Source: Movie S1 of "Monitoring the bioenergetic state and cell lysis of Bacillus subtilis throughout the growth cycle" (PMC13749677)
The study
The authors develop fluorescence assays for the energy state and integrity of Bacillus subtilis cells at different stages of growth, using a voltage-sensitive dye and a membrane-impermeable DNA dye.

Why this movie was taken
It tests the DNA dye on individual cells. Wild-type B. subtilis (strain 168) cells sit on LB time-lapse slides with 100 µM CCCP, an uncoupler that carries protons across the membrane and collapses the proton motive force, and 200 nM SYTOX Green. SYTOX Green is kept out of cells with an intact membrane and becomes strongly fluorescent when it binds DNA. Three stacked panels show the same field: phase contrast (top), SYTOX Green fluorescence (green, middle) and the merge (bottom). The printed clock runs from 10 to 365 min over 72 frames, about 5 min apart; what zero refers to is not stated. No scale bar is visible in the frames seen.

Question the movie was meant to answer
How do phase-contrast appearance and SYTOX Green signal change over time in each CCCP-treated cell, how do the two relate in time, and do cells differ?

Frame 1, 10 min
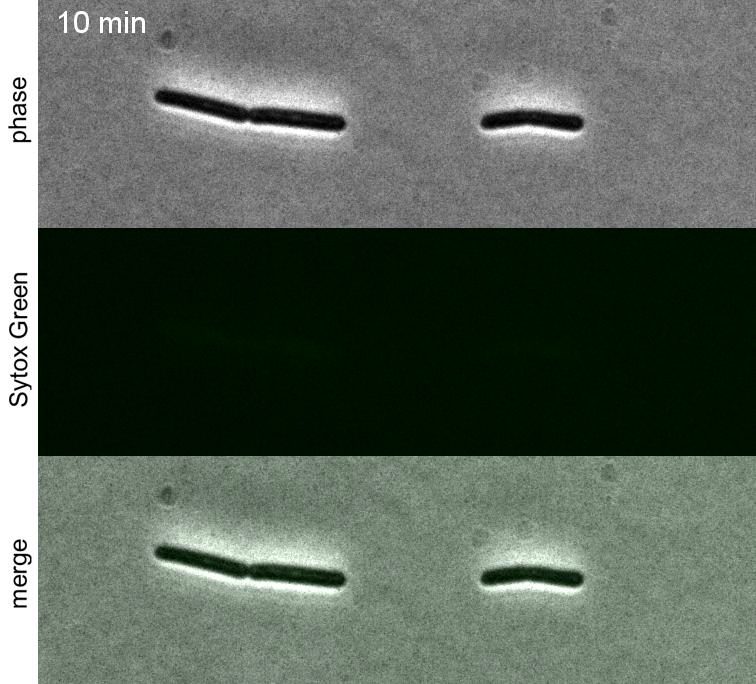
These *Bacillus subtilis* rods are walled cells, each with a thick peptidoglycan layer holding turgor around a single cytoplasmic membrane. Respiration normally pumps protons out across that membrane, and the resulting proton motive force drives ATP synthesis, transport and motility. It also helps restrain autolysins, the cell's own wall-cutting enzymes: in earlier work on this species, de-energising the membrane triggered autolysis. CCCP shuttles protons back in and collapses the gradient without itself punching holes, so the movie asks whether and when energy loss turns into loss of integrity. SYTOX Green reports a membrane breach by reaching the DNA, while phase darkness reports how much dense cytoplasm the cell retains.

At 10 min all the cells still look structurally intact. Two rods remain joined end to end at a narrow division site, and a separate rod, slightly bent near its middle, may be a pair with a less obvious septum. All are uniformly phase-dark, so they have kept their contents, and SYTOX Green is barely above background. That faint rod-aligned haze could be autofluorescence or a trace of bound dye; it is far from the bright DNA staining expected of a permeable cell. The cells are presumably already de-energised, but neither channel measures that directly.

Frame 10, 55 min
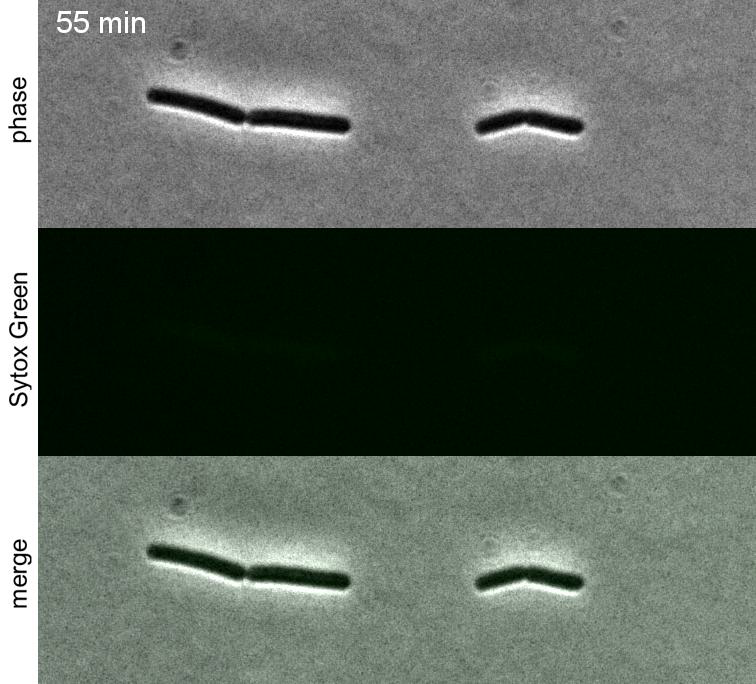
The cells have nearly stopped growing, yet their membranes remain closed to SYTOX Green. Over 45 min each rod has lengthened only by roughly 5-8%, whereas healthy *B. subtilis* in LB would typically double at least once. That fits an energy-starved cell: without the proton motive force, ATP and nutrient uptake fall, so precursors for new wall and cytoplasm probably run short. The small extension could be residual synthesis or slight loosening of the wall under turgor.

Wall remodelling has not stopped completely. The separate rod has gradually bent more sharply at a small mid-cell notch, which strengthens the idea that it is a pair with a septum, and the junction in the other pair is more clearly cleft. Autolysins splitting the septal wall would explain both, though slight growth against the slide could also increase the bend.

All cells stay phase-dark and the dye remains near background, so any energy collapse has not yet caused detectable leakage.

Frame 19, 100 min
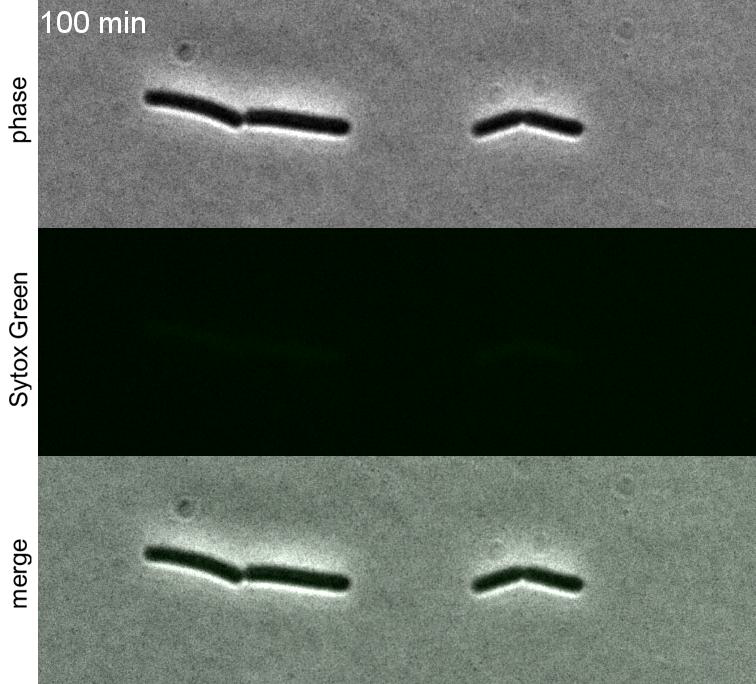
The cells remain arrested but structurally closed, so prolonged CCCP exposure still has not turned into a membrane breach. Elongation has slowed further, to about 1-3% over 45 min, close to the measurement limit, as expected if the energy supply for wall and protein synthesis stays low. All cells are still fully phase-dark, and SYTOX Green remains a faint haze with no clear rise in any of them. Because the dye should stain DNA soon after entry, its absence argues that the uncoupler does not itself open the membrane to the dye; any later damage would need a slower, secondary process.

The wall is still changing shape slightly. The bent rod is kinked a little more sharply at its mid-cell notch, and in the joined pair one cell curves more toward the junction. Continued autolysin cutting at septa could loosen these sites, but residual growth against the slide could give the same bending.

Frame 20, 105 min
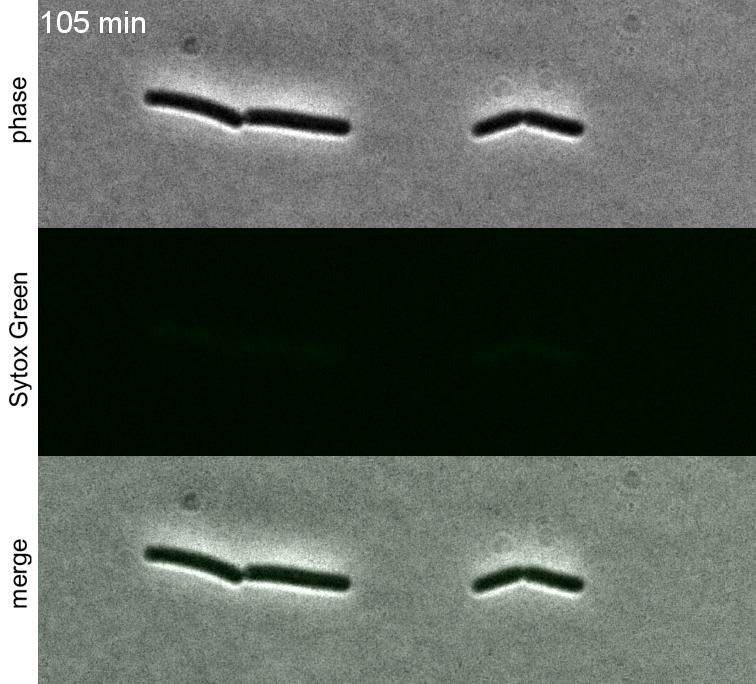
The cells did not visibly change over these 5 minutes: all stay uniformly phase-dark and SYTOX Green remains a faint haze along each rod, so every membrane still excludes the dye and holds its cytoplasm in. Neither the cleft junction of the joined pair nor the kinked notch of the bent rod has opened or bent measurably further, which means that any autolysin cutting at these septa is too slow to show on this timescale and has not breached the wall enough to let a cell burst.

The steadiness tells us that these cells, presumably de-energised, can hold their structure for a long time without visible decline. Probably the existing wall and lipid bilayer need little energy to persist, and damage, if it comes, would have to build up out of sight of both readouts.

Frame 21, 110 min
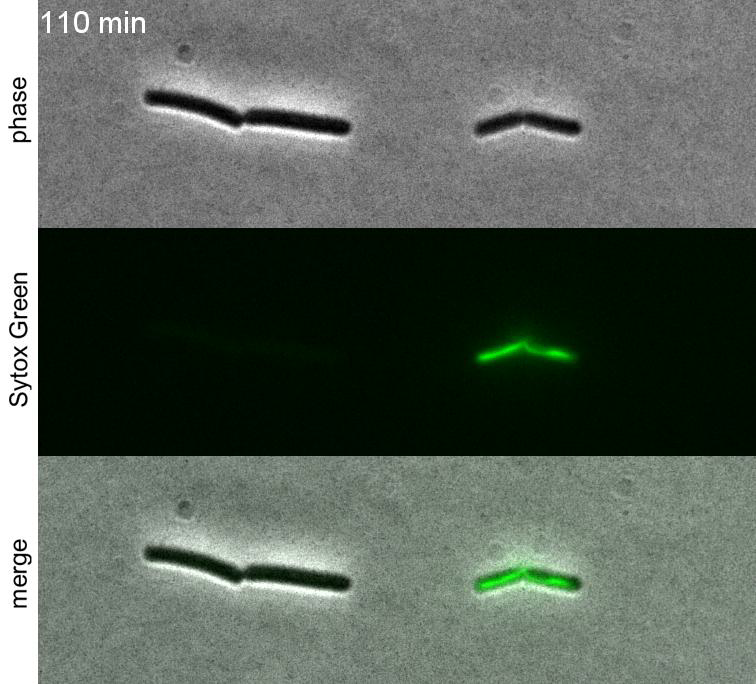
The membrane of the bent rod has failed: SYTOX Green went from near background to bright along both arms in under 5 minutes, so the dye has reached the DNA. An abrupt breach after at least 95 quiet minutes of recording fits slow hidden damage reaching a threshold better than direct permeabilisation by CCCP. The rod also shortened by about 4% and became slightly less phase-dark, as expected if turgor collapsed, the stretched wall recoiled and some solutes leaked out. It still keeps its rod outline and much of its dense content, so this is permeabilisation without bursting.

Stained DNA runs along one arm but is concentrated toward the far end of the other, and a faint haze at the mid-cell bend, spreading furthest from its outer side, could be DNA escaping there. Autolysin cutting at the presumed septum is a plausible cause, unproven here. Both arms failing together means either a shared cytoplasm or a breach at the septum affecting both cells.

The joined pair stays dark in phase and excludes the dye, so cells under the same treatment fail at different times.

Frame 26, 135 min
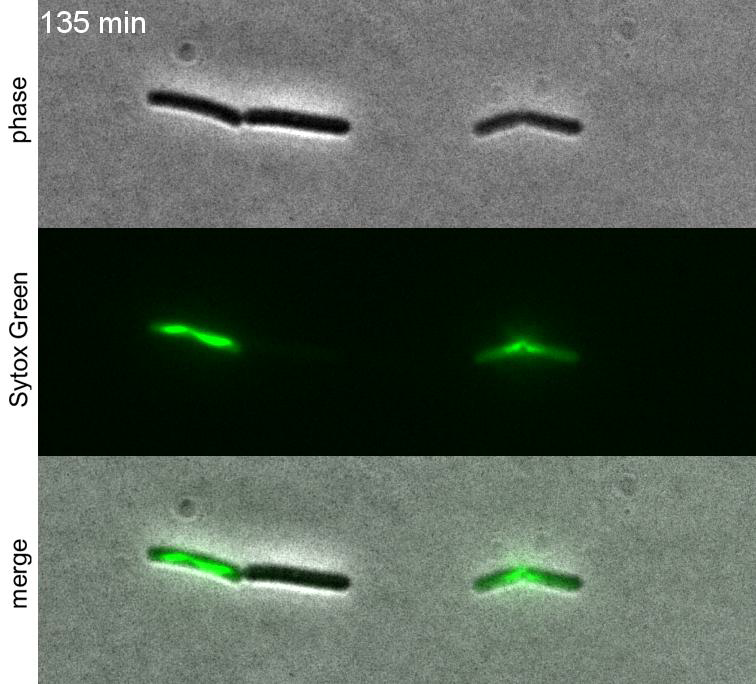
The membrane of one cell in the joined pair has now failed while its sister still excludes the dye, so the pair's septum has already sealed two separate cytoplasms and each cell fails on its own. The first sign was mechanical: by 125 min the cell had abruptly shortened by about 4%, consistent with lost turgor, while SYTOX Green showed only a barely detectable thin line along its DNA. The dye was bright by 130 min and brighter still by 135 min, as more bound a wavy, two-lobed nucleoid. Small solutes and water may therefore have escaped a few minutes before much dye got in, perhaps through a breach that was small at first. The cell remains largely phase-dark: dye entry comes before most of the loss of cell contents.

The bent rod shows the later stage. Since 110 min its phase darkness has faded gradually, probably as cytoplasm leaks or is degraded. Its SYTOX Green signal has dimmed along both arms and concentrated at the mid-cell bend, with haze on the outer side. The rod's total signal fell only by about 10%, so most of the change is DNA moving toward the bend rather than bleaching or breakdown, which strengthens the case for a breach there. Autolysin cutting at the septum remains a plausible cause.

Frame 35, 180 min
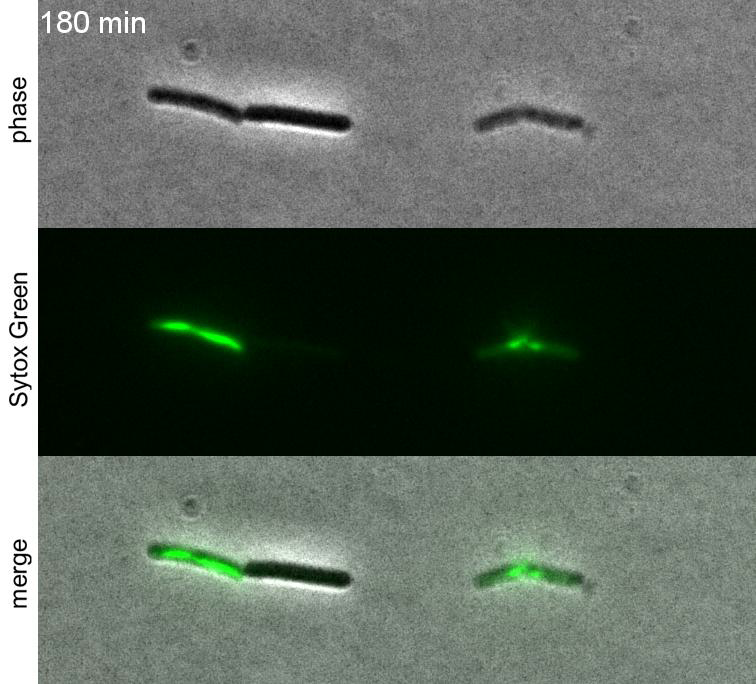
The two breached rods are now losing their contents slowly, over tens of minutes, whereas dye entry took only minutes. The permeabilised cell of the pair fades only modestly, from black to dark grey, and looks slimmer, as expected if some protein and other cytoplasm leak out or are degraded inside a wall that still holds the rod shape. Its SYTOX Green stays bright, so most DNA remains inside; the nucleoid lobes become slimmer and reach closer to the septal pole, probably because the DNA relaxes as crowding falls.

The bent rod is further along, having lost more than a third of its phase darkness: its arms keep dimming in both channels, and the remaining DNA signal condenses into two spots flanking the mid-cell bend, with haze still outside. At 150 min a small grey bulge appears at one pole and persists without detectable dye. It may be extruded membrane or cytoplasm leaving through a second weak point, though attached debris is possible.

The sister cell stays phase-dark and essentially unstained, 50 min after its neighbour failed, so the shared septum still protects it.

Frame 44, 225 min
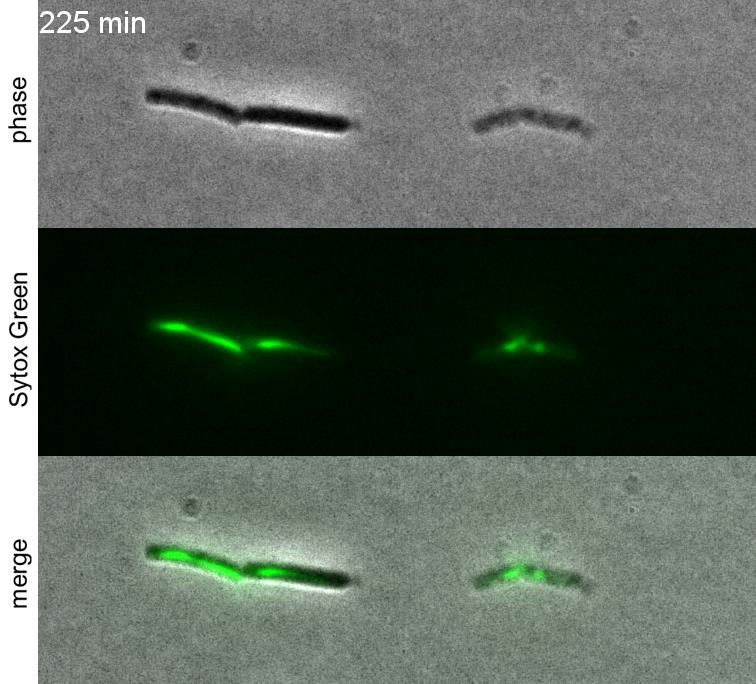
The last intact cell has now lost its barrier: the sister in the pair was brightly stained by 225 min, about 95 min after its neighbour. The failure had a faint prelude. From about 175 min a thin line of signal inside the cell crept up, roughly doubling by 220 min yet staying under a tenth of the jump that followed. That suggests a trickle of dye through a slightly leaky membrane before the main breach, although rising autofluorescence could look similar. Three steep entries at widely spaced times still fit damage reaching a breaking point in each cell separately.

The sister remains mostly phase-dark and, unlike the other two, has not abruptly shortened, so it may have lost turgor more gradually or had less to lose. Its dye is strongest in the septal half, perhaps because it entered there or the nucleoid lies unevenly. A small grey bulge appears at its outer pole at the same time, suggesting cytoplasm or membrane is being pushed out, so that pole is another candidate breach site. This also makes extrusion likelier for the bent rod's similar bulge.

The first-breached cell of the pair keeps bright DNA in a slimmer strand, and a faint haze has built up beside its septal pole, possibly DNA beginning to leave there. The bent rod grows paler and mottled.

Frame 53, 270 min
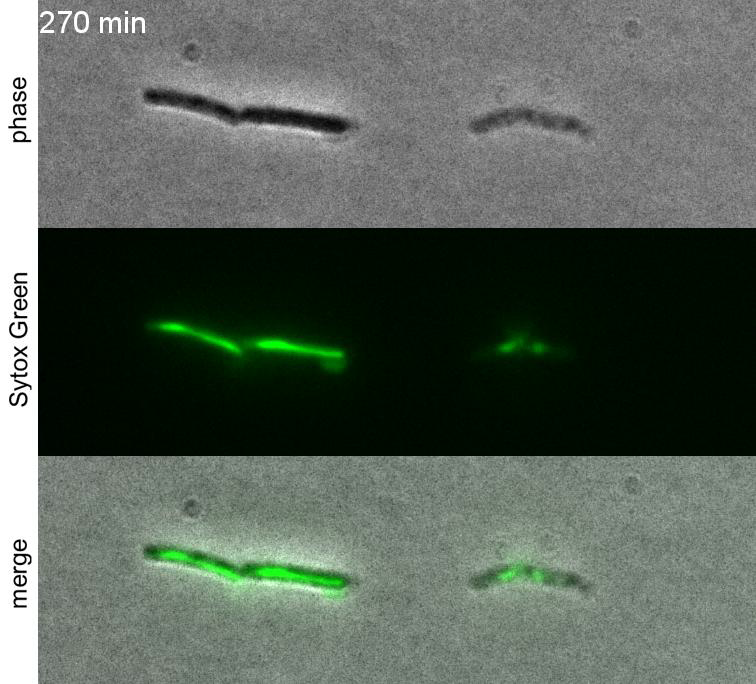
The sister cell is now spilling some of its DNA, so its envelope must have an opening large enough for chromosome loops to pass. Its SYTOX Green stain was strong only in the septal half at 225 min, extended almost to the outer pole by 230 min, and appeared beside that pole as a small rounded cloud from 235 min. The cloud grew until about 245-250 min and then held its size. The DNA probably spread toward a polar breach, although slow dye binding could explain the first spread. This favours the pole over the septum as the main exit and makes an uneven nucleoid likelier for the early pattern. In phase contrast a faint grey patch with a rounded edge occupies the same place, so some dense material probably left with the DNA. That favours DNA inside extruded membrane or cytoplasm over bare tethered loops, without excluding them.

The sister's phase darkness fades only modestly, so it still holds much of its cytoplasm. Its neighbour retains bright internal DNA with only a diffuse haze beside its septal pole, while the bent rod's remaining DNA signal dims further: similarly treated cells lose contents by different routes.

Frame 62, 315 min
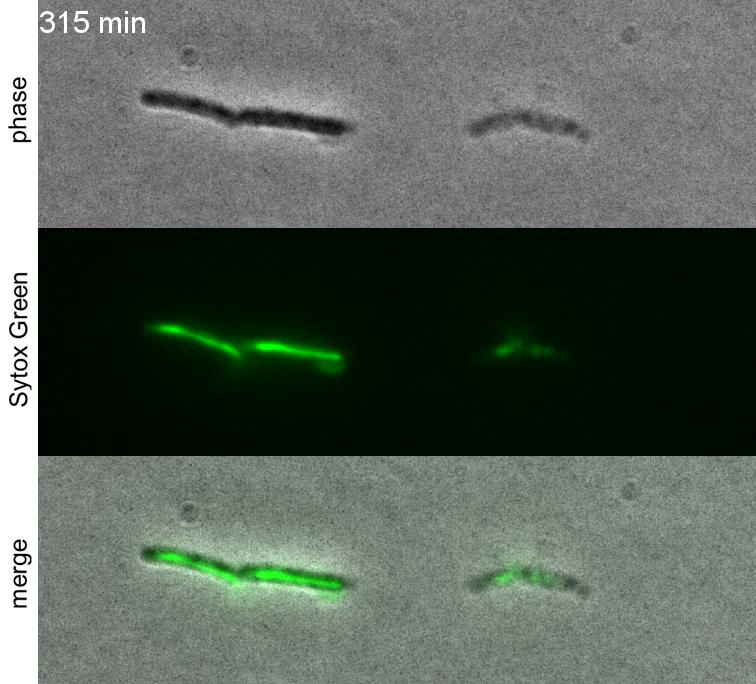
All the cells are now permeable and simply running down: no new breach appears, and the remaining changes are slow losses of content. The sister cell has drained most visibly, its phase darkness fading gradually from near-black to a patchy dark grey. The outer-pole end stays somewhat darker than the septal half, so the remaining dense cytoplasm is unevenly distributed, perhaps as aggregated protein. Some 90 min after dye entry it has lost only about a fifth of its phase darkness, much as its neighbour had at the same age. The two cells of the pair failed 95 min apart but then drained at similar rates, which suggests similar openings or breakdown rates once the barrier was gone. The bent rod lost about twice as much in the same time.

The sister's external DNA cloud keeps its size and place, supporting tethering or enclosure over free release. DNA inside both cells of the pair remains bright but dims slightly, which bleaching could explain. The bent rod's residual DNA fades further into blurred spots within a pale rod outline, probably through continued DNA breakdown or escape, while its wall still holds the shape.

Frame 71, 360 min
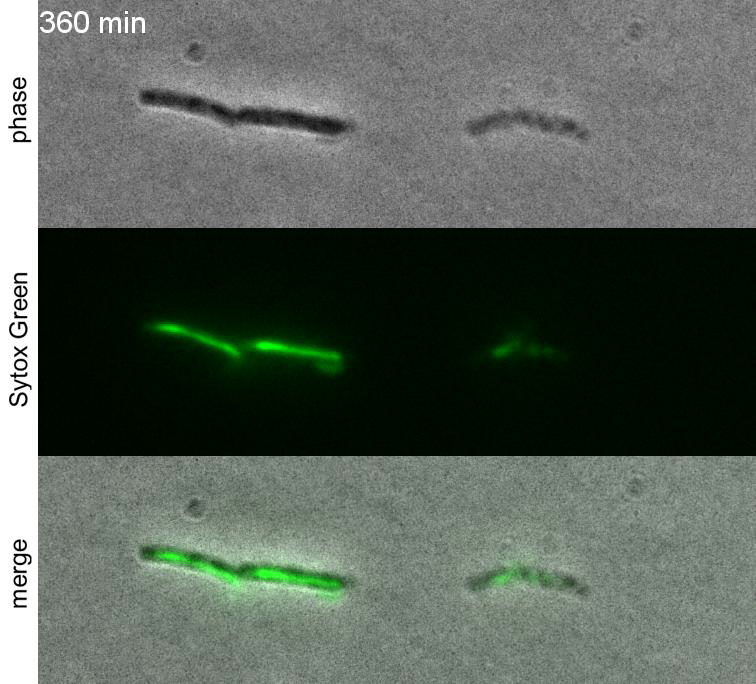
All three dye-stained bodies are only running down further, with no new breach and no sudden loss of content. Those of the pair still hold bright, rod-aligned DNA and much dense material, though their phase darkness is slightly patchier. The sister's external DNA cloud stays beside its outer pole, slightly fainter, which again fits tethered or enclosed DNA. The bent rod loses a little more of its already weak SYTOX Green signal and remains a pale, mottled outline, so its wall still outlasts most of its contents.

Time since dye entry does not explain these differences: the bent rod and the first-breached cell of the pair opened only about 20 min apart, yet after some 230-250 min the bent rod has lost about 60% of its phase darkness and 70% of its DNA signal, whereas the other has lost only about 30% of its darkness and keeps its nucleoid. Probably the size and site of each opening, or local autolysin and nuclease activity, set the pace. SYTOX Green therefore marks the start of permeability, while phase darkness follows later, variable loss of content.

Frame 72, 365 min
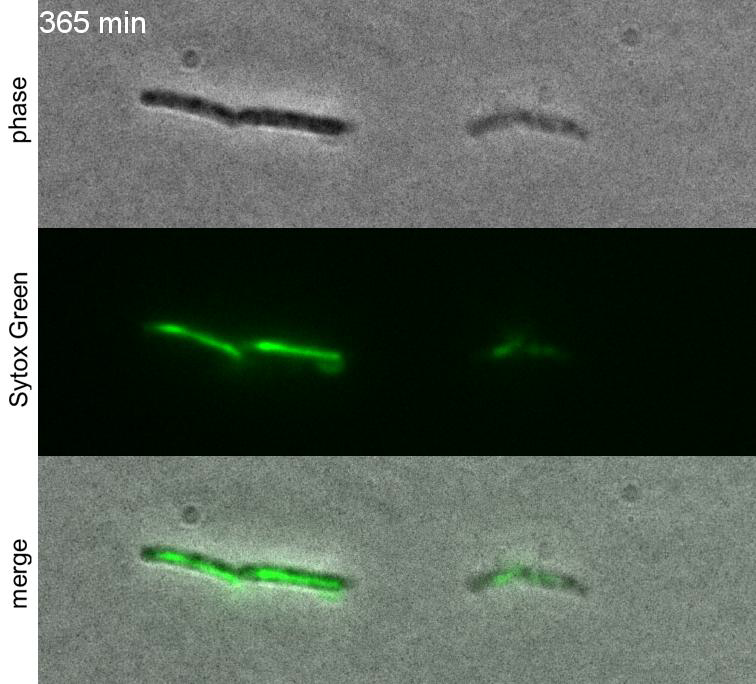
The permeable cells did not visibly change over these last 5 minutes. Both cells of the pair keep bright, rod-aligned DNA inside largely phase-dark bodies, and the bent rod remains a pale outline with weak SYTOX Green spots. Its slightly smoother look is within what a small focus shift could produce. The sister's external DNA cloud looks a little rounder but stays beside the outer pole, as flexible DNA would if tethered or enclosed. That change is too small to count as new release.

This steadiness shows that permeabilised cells can persist as wall-held bodies for hours: about 235 min after dye entry in the pair's first-breached cell and 140 min in its sister. Neither has burst, probably because the wall still confines most of the chromosome and dense material after the membrane barrier is lost. A phase-dark rod is therefore not necessarily an intact cell, and SYTOX Green reveals the breach much earlier.

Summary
*B. subtilis* normally uses its proton motive force to power growth, and membrane energy also helps restrain the autolysins that cut its wall. CCCP collapses this force without itself making holes. From 10 to 105 min the rods barely elongated, stayed phase-dark and excluded SYTOX Green, although the bent rod kinked from about 14 to 30 degrees at mid-cell. The membranes then failed separately: the bent rod by 110 min, one cell of the joined pair by 130 min, and its sister by 225 min. The dye reached the DNA within one or two frame intervals, while dense contents faded over tens of minutes or longer. The first two bodies shortened abruptly by about 4%, consistent with lost turgor; the sister did not, and a trace of signal crept up in it for about 45 min beforehand. DNA gathered at the bend of the bent rod, with haze on its outer side, and from 235 min the sister had a DNA cloud beside its outer pole. By 365 min the bent rod was a pale remnant, whereas the pair kept bright DNA and much dense material. Autolysin damage to the wall is a plausible cause but was not measured.

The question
The movie answers this clearly for these few cells, but only partly in general. Every cell was phase-dark and unstained at first (10 and 105 min). SYTOX Green then rose sharply, with at most slight phase fading at that moment (110, 130 and 225 min). Greater phase loss followed gradually (180, 270 and 365 min), so dye entry marks the breach and phase darkness reports later loss of contents. In one cell, shortening at 125 min came a frame before bright staining. Cells differed in timing, by 95 min even within the pair. After entry the pair's two cells faded at similar rates, losing about a fifth of their phase darkness in 90 min, while the bent rod lost about twice as much. With three stained bodies and no untreated control, the movie cannot give the spread of delays or prove that CCCP caused the failures.

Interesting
1. DNA appears outside the mid-cell bend of one rod and beside a pole in the sister. Breaches may favour sites of past or ongoing division, where autolysins act. The external signal is fairly certain, the breach sites less so. In earlier work a membrane-active peptide lysed *B. subtilis* only when the major autolysins LytC, LytD, LytE and LytF were present (PMC5343580). Membrane and wall dyes, with the same mutants, could test whether this holds under CCCP.

2. The bent rod kinked progressively before it failed, and its arms were stained together. Septal splitting may have weakened it, or the arms may have shared one cytoplasm. The kink is clear but the cause is a guess. A membrane dye and photobleaching of cytoplasmic GFP would show whether a septum separates the arms, and tracking many cells would show whether kinking predicts early failure.

3. The sister's DNA cloud stayed in place for about two hours and coincided with a faint grey patch in phase contrast, suggesting DNA inside extruded membrane or cytoplasm rather than bare chromosome loops. Its persistence is clear, its nature uncertain. Adding DNase would remove exposed DNA but spare enclosed DNA, and a membrane dye would reveal any vesicle.

